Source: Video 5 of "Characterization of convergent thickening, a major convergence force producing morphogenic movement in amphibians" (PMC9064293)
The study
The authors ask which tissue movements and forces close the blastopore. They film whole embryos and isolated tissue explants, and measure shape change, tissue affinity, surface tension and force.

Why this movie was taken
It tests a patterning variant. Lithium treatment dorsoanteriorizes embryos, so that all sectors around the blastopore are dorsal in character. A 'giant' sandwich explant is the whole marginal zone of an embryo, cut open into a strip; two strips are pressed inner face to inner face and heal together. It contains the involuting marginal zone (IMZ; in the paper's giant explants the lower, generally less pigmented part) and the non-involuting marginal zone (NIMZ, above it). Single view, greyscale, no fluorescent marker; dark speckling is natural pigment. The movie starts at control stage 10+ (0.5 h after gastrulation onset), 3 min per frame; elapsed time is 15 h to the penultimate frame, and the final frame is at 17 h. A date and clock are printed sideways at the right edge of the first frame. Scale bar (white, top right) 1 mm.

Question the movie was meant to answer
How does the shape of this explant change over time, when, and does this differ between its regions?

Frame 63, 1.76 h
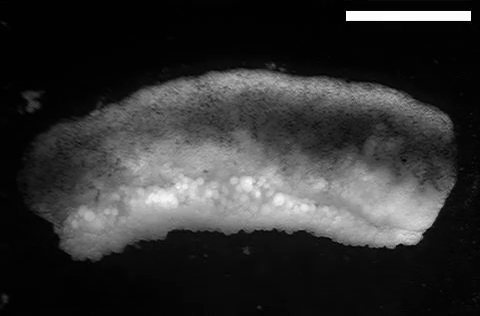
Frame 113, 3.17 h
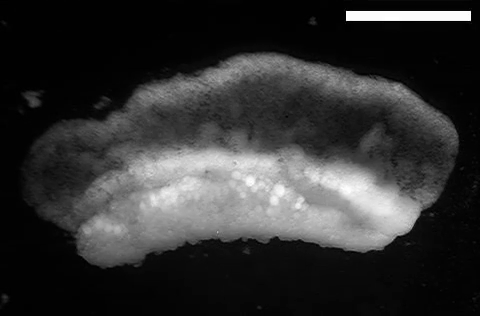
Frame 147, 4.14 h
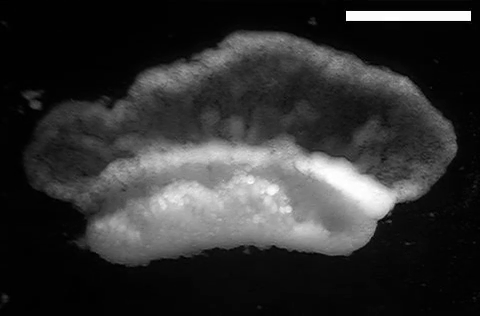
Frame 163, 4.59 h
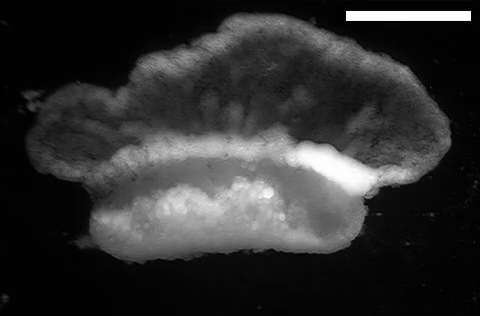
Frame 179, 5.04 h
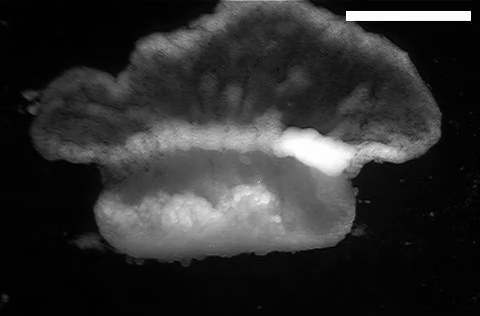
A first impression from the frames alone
A groove opens into a smooth grey band while the ridge gathers into a scalloped, overhanging mass: the surface layer may be retracting off deep mesoderm. Frames: an oblique crease near one vegetal corner (about 1.5-2.9 h) opens into a smooth grey band. The ridge on its animal side shortens, thickens and gains a sharp, lobed vegetal border that seems to overhang the band (5.3-7.3 h). The ridge surface is granular with some pigment specks, while the band is smooth. Inference: besides being a convergent-thickening zone or passive buckle, the ridge could be superficial epithelium retracting and bunching, or a lip-like roll trying to involute with nowhere to go. The band would then be newly exposed deep mesoderm, and its widening would overstate true extension. Confidence: shape change high, identity low.

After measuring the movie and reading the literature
Folded ridge above a growing smooth band
In one lithium-treated frog explant a bright ridge gathers into a lobed, seemingly overhanging mass while a smooth band widens below it, and pigment spots suggest that at least part of the band is original surface rather than deep tissue laid bare.

The deciding tests, a surface label and sections, cannot be run on this movie. What follows is one explant.

The shape change is real. An oblique crease near the right vegetal corner opens into a grey band between about 1.5 and 3.2 h. The ridge above it shortens from 880 to 445 um and thickens from 209 to 266 um between frames 133 and 217. Its vegetal border becomes sharp and lobed and seems to overlap the band. The sharpening is temporary: edge slope reaches 0.335 at frame 239 and falls to 0.10 by frame 309, when the mass blends into the neck.

The reader asked whether the ridge is surface epithelium pulled off deep mesoderm, leaving the band naked. Natural pigment gives a partial test. On the left, pigment runs across the border without a visible free edge, and 2 of 3 successive speck intervals lengthen between frames 201 and 241. Mid-explant, one speck in the band was followed back to frame 1, on the outer surface, with a 2.2 px forward-back error; it was the only one of nine seeds that good. The ridge edge moves from about 5 to about 66 px away from it. That spot was therefore not uncovered by the ridge. That the speck marks epithelium, not deep pigment or debris, is inferred.

Other measurements count against simple flow out of the ridge. None of seven specks followed near the edge clearly crossed it; one left-hand interval shortened from 23 to 15 px before lengthening; and the gap between the ridge-edge and mid-band specks grew from 14 to 68 px with no marker between. Stretch and exposure look alike there. I put a folded, thickened upper IMZ continuous with the extending band at about 50%, and local exposure at about 30%. The first fits the paper's legend, that a thickened mass feeds the extending tissue.

Retraction does happen in this explant, earlier and lower: at 0.3-1.2 h a sheet withdraws and uncovers round yolky cells (by eye). Similar retreat is visible in 5 of 5 other movies opened, and the paper describes it. None of the five shows a lobed overhanging ridge, but none is lithium treated.

So the observation is confirmed, a wholly naked band is unlikely, local exposure remains open, and the main behaviour is already described by the authors. The remaining novelty is small.

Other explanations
(a) Epithelium retracts into the ridge and the widening part of the band is naked deep mesoderm: about 30%, higher for the right half. For: sharp lobed border that moves as a material line, unmarked 5-fold opening mid-explant, no specks crossing; epithelial retraction in 5 of 5 other movies and in the text. Against: speck 426 visible from frame 1, pigment continuous over the left border, no pigmented free margin like those in Videos 2, 6 and 7, edge later fades (re-spreading could also do this). (b) Lip-like roll that fails to involute: about 10%. For: apparent overhang on the right, about 5.3-8 h. Against: no speck seen passing under it; few specks there, so a weak test. (c) Passive buckle where fast-converging IMZ meets slower NIMZ: about 9% alone, and compatible with the best explanation; stress not measured. (d) Lighting or focus artefact: under 1%; speck separation does not depend on overall brightness.

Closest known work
Nearest: PMC9064293 (source, opened): same movie, thick mass feeding extension, and epithelial retraction as a general property of sandwich explants. Left as new: only the temporary lobed overhang and the speck evidence on what covers part of the band, in one explant. PMC5896886 (opened at passages): convergent thickening feeds cells into front-to-back convergent extension in giant explants, and deep intercalation is hidden beneath superficial epithelium; the passages found show no lithium ridge. PMC8553573 (not opened, abstract only): head versus trunk mesoderm behaviour in explants.

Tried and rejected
An earlier version of this report said surface had passed from ridge to band; the speck positions do not show a crossing (0 of 7), so that claim is withdrawn. Dense optical flow: first attempt saved nothing; the lighter flow puts the velocity step inside the band rather than at the bright edge, but the band lacks texture, so it is not used as proof. Backward tracks to frame 1, forward-back errors: 426 2.2 px, 208 4.1, 410 5.7, 294 7.1, 306 10.0, 435 16.5, 247 39.7, 244 44.8, 240 52.2; the 435 track collapsed onto 426. The extra NIMZ seed, not placed on a speck, missed by about 9 px, so it is a failed control. Only 426, also visible by eye in every frame shown, is used back to frame 1. Ridge size after f217 rejected because the image dims. Yolk-border positions at early times are by eye.

